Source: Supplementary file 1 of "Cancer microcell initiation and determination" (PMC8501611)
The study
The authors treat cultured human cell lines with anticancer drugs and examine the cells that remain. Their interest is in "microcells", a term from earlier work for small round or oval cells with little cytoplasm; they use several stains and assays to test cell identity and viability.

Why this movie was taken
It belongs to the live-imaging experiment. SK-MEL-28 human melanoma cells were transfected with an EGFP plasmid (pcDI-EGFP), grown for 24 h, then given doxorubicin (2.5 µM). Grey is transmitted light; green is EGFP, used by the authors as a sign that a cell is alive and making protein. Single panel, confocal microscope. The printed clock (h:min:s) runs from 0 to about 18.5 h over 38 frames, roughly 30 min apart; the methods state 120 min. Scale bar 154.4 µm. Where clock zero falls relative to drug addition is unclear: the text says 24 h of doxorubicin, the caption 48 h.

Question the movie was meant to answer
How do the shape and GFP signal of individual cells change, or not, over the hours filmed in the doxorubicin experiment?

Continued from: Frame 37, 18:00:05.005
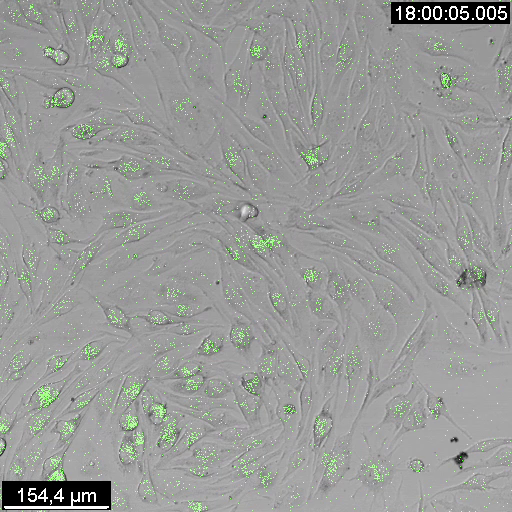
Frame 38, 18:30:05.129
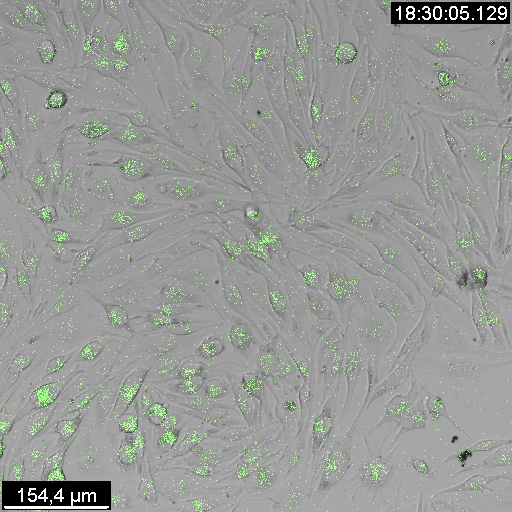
The rounded upper-left cells end differently. The sphere of 17:30 loses its side lobes and becomes a smoother, duller oval, so its blebs have been drawn back in, which needs a rebuilt actin cortex (PMC4632591). The blebbed cell below it instead shrinks to a smaller, dark-rimmed sphere, which fits continued contraction, though not proven death. The large cell that rounded at 15:00 is no longer a sphere: two flat, signal-dense bodies lie at its site, one beside the other. After 2.5 to 3.5 h of rounding, that fits a slow division with both daughters respreading; one cell with two signal clusters, as it had before rounding, is the alternative.

The cell above the central stream draws into one rounded body about a quarter narrower, with the bright lobe now inside its outline, so it is either retracting its blebs or still contracting. The cell near the larger lower-right clump lengthens again, while a flat upper-central cell becomes a smooth sphere within the interval, through mitotic entry or loss of adhesion.

The broad lower-left cell holds its signal in this interval, but at about eight times its level at clock zero. Over 18.5 h, most cells stay attached, many reverse their rounding and a few die. Accumulation of signal is supported, while EGFP synthesis as its source is not established.

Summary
SK-MEL-28 cells hold their spread form through adhesions and a tensioned actin and microtubule cytoskeleton, and doxorubicin, by damaging DNA, would be expected to block division or kill. Most cells here stayed attached for 18.5 h, while a minority rounded and then diverged. Many recovered: the central tethered cell flattened by 09:30, a small cell round since 08:30 became a spindle by 16:00, and even the left-of-centre cell that broke into lobes at 13:30 probably respread by 15:00. A few died: the upper-margin cell blebbed into vesicles by 05:30 and was a remnant by 06:00, and a right-margin cell probably died by swelling, vacuolating by 07:30 and ballooning by 08:00. Two cells probably divided between 09:00 and 10:30, and a third possibly did between 15:00 and 18:30. Signal in the EGFP channel climbs steadily, to about 2.5 times its starting density over cell-covered areas by 05:30, four times by 10:30 and eight times by 18:30; bare areas rise only about threefold from a very low level.

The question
The movie answers this partly. Shape is answered well: most cells stay spread, many round reversibly, and a few fragment or swell. Signal rises in most cells, most strongly in lower-left cells, and this outlasts frame flicker. It fits continuing EGFP synthesis, but accumulating doxorubicin fluorescence or autofluorescence could contribute, particularly as nearly all cells brighten although transfection usually reaches only a fraction; in other tumour cells doxorubicin is trapped in lysosomes (PMC7882688). Without untransfected or drug-free controls, the source and the drug's effect stay unresolved, as does the uncertain clock zero. No small round cell can be identified as a microcell from shape alone, and small spheres here often became spread cells again.

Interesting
First, signal may not mark life or even EGFP. It stays dense over the upper-margin remnant to 18:30 and rises over the swollen right-margin cell, and in one upper-central cell it fills only one half from 13:00, where freely diffusing EGFP would be expected to spread. I am confident of the signal, less of its source; a permeability dye, spectral imaging and untransfected treated cells would test it.

Second, long rounding can end without visible division, as in the cell round from about 08:30 to 15:30 and the upper-central cell round from 10:30 to about 17:00. This could be mitotic slippage, which leaves a tetraploid cell (PMC6274067), or simple loss and recovery of adhesion. Confidence in the shape change is high, in slippage low; a histone reporter with a cyclin B sensor would separate them.

Third, blebbing was a poor predictor of death. Several cells that lobed strongly left flat, signal-bearing cells at the same site within one to two hours, while the upper-margin cell fragmented. Some may be distorted divisions. I am moderately sure of the respreading; a nuclear marker with a caspase sensor, with and without doxorubicin, would separate division, recovery and death.

